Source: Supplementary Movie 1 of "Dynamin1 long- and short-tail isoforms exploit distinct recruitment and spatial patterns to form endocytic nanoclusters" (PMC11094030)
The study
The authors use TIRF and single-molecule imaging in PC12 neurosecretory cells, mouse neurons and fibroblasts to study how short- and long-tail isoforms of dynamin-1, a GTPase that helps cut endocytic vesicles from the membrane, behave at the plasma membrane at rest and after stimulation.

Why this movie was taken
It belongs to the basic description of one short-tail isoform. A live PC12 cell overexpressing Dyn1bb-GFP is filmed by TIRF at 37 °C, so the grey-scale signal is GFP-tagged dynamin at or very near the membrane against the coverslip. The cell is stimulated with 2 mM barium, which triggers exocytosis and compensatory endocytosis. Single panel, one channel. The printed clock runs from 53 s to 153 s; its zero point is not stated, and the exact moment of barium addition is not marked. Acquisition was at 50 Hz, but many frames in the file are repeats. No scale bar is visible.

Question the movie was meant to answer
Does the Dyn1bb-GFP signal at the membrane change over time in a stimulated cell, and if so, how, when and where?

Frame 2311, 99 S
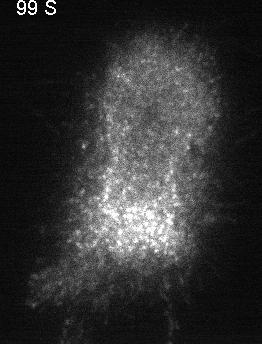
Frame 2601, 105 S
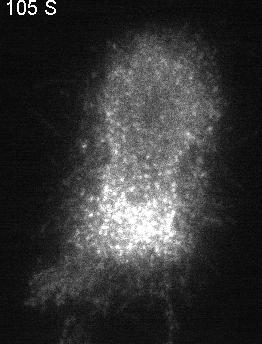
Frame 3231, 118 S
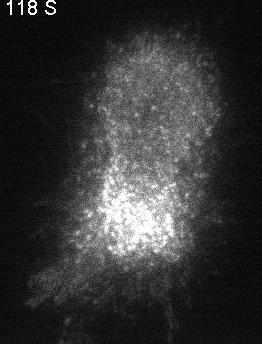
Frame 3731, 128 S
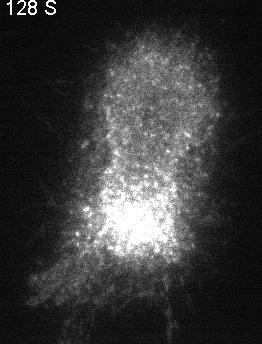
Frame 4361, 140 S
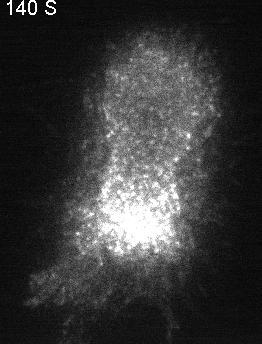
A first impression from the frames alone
Dyn1bb accumulates in one polarised membrane domain rather than over the whole stimulated cell. Seen: from about 95 s puncta crowd and merge at the process-bearing end, while the far end of the same footprint gains little (earlier notes: at least 60% versus under 20% over the movie). Barium in the bath should reach the whole cell, so a global trigger gives a local response. Known: dynamin is recruited where phosphoinositides, SH3 partners and endocytic sites are available. Inference: secretion sites, calcium channels or the recruiting lipid and partners are probably polarised toward the processes, and the zone richer in dynamin at 53 s is the one that amplifies. Closer adhesion of this end is the main alternative.

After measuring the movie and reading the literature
Dynamin gathers under one end of a cell
In the one filmed cell, after a stimulus that bathes it all, the membrane-cutting protein dynamin brightened mostly under one end, which the authors already describe and measure in other cells as high- versus low-fluorescence areas.

This is one cell in one movie, without a membrane marker, an unstimulated stretch or a secretion marker. What causes the pattern cannot be tested here.

The pattern itself is real. From 53 to 153 s dynamin signal rose 1.62-fold under the body at the process-bearing end and 1.17-fold at the far end. Saturation makes the first number a minimum, and the almost unsaturated left flank rose 1.57-fold, so clipping did not create the effect. The ends parted near 90 s and most of the difference had appeared by 110 s. Drift and repeated frames do not explain it.

Two corrections narrow the claim. The far end is not silent: its bright spots doubled or tripled. Nor does the whole process-bearing end respond: its right flank stayed at 1.01.

The likeliest reading is the authors' clustering phase. Puncta sharpened before the diffuse level rose, and contrast grew more than the floor. But contrast outpaced floor in the far end and waist too, and haze under the cell could mimic this. A further test, whether the starting pattern was merely amplified, was inconclusive and leaned slightly toward amplification. The same end is spreading, with signal between the processes up from 4.6 to 22. Closer contact with the glass therefore remains a serious contributor.

The reader's idea that the initially richer zone amplifies is partly right. Richer blocks gained more, yet blocks matched at 60-80 units rose 1.44 to 1.49-fold in the core and left flank, 1.24-fold at the top and 0.99-fold on the right. Polarised secretion, calcium channels or lipids could explain that, but they are untested.

The authors suggest that dynamin drains from low areas into high ones. Here the rest of the footprint gained about 10% after 95 s, so no donor is visible; their low areas peak on average near 180 s, after this movie ends.

The source paper reports the finding. It defines high and low fluorescence areas, plots both and measures fold change in 19 Dyn1bb and 23 Dyn1ab cells. Its stills also speak against a single polarised domain: one patch in Fig. 1b, two in Fig. 1a, three corners in Fig. 2a. With this movie, a single patch appears in 2 of 4 cells. The nearest other paper opened, on chromaffin cells, shows local secretory zones after a bath stimulus but no dynamin. What remains is where such areas sit relative to processes, from one cell, so the score is low.

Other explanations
1. Closer adhesion or spreading at this end (about 25% as main cause, perhaps half as contributor). For: gap between processes 4.6 to 22, process fan x1.73; pattern slopes above; growing region is where the cell spreads. Against: contrast outpaces floor (but see haze caveat), and the right flank of the same end stays flat. Needs a membrane marker; not excluded. 
2. Lateral transfer from the rest of the visible footprint as sole supply, the authors' trap idea. Not seen up to 153 s: far end +9.8%, all outside the hot box +9.6% after 95 s, 270 pixels falling by more than 8 units against 9195 rising by more than 20; right flank -2.4%. Not refuted: mean LFA peak in the paper is about 180 s, after this movie ends. 
3. Drift, focus, illumination, splicing (under 5%): drift at most 1 px, neighbouring flank flat; perfect focus stated in Methods. 
4. Polarised secretion sites, calcium channels or recruiting lipid: plausible, wholly untested.

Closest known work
PMC11094030 (source, opened): nearest by far; same construct, stimulus and effect, quantified in 19 Dyn1bb and 23 Dyn1ab cells. Left over: position relative to processes, not discussed in the parts read. 
PMC6190647 (opened passages): chromaffin cells under K+ depolarisation; secretory events accumulate at local cortical expansions and retractions. Same: local response to a bath stimulus. Different: no dynamin. 
PMC2409078 (opened passages): dynamin-1 and -2 at clathrin spots in unstimulated PC12 cells; no zone. 
PMC5524891 (opened passages): Dyn1xB near retinal ribbon synapses, more in dark-adapted tissue; fixed tissue. 
PMC6899846, PMC12526769, PMC10542163, PMC11329700: search openings only, not opened.

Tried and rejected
Drift, repeated frames, global illumination: rejected. Saturation as the source of the gain: rejected by the left flank. Starting brightness as sufficient: rejected by start-matched blocks. A fully local or end-wide response: rejected. Visible loss elsewhere feeding the zone by 153 s: not seen. Pattern persistence as a test of membrane approach: inconclusive. Not run: membrane-marker ratio, unstimulated control, overlap with exocytosis; no such data in the files.

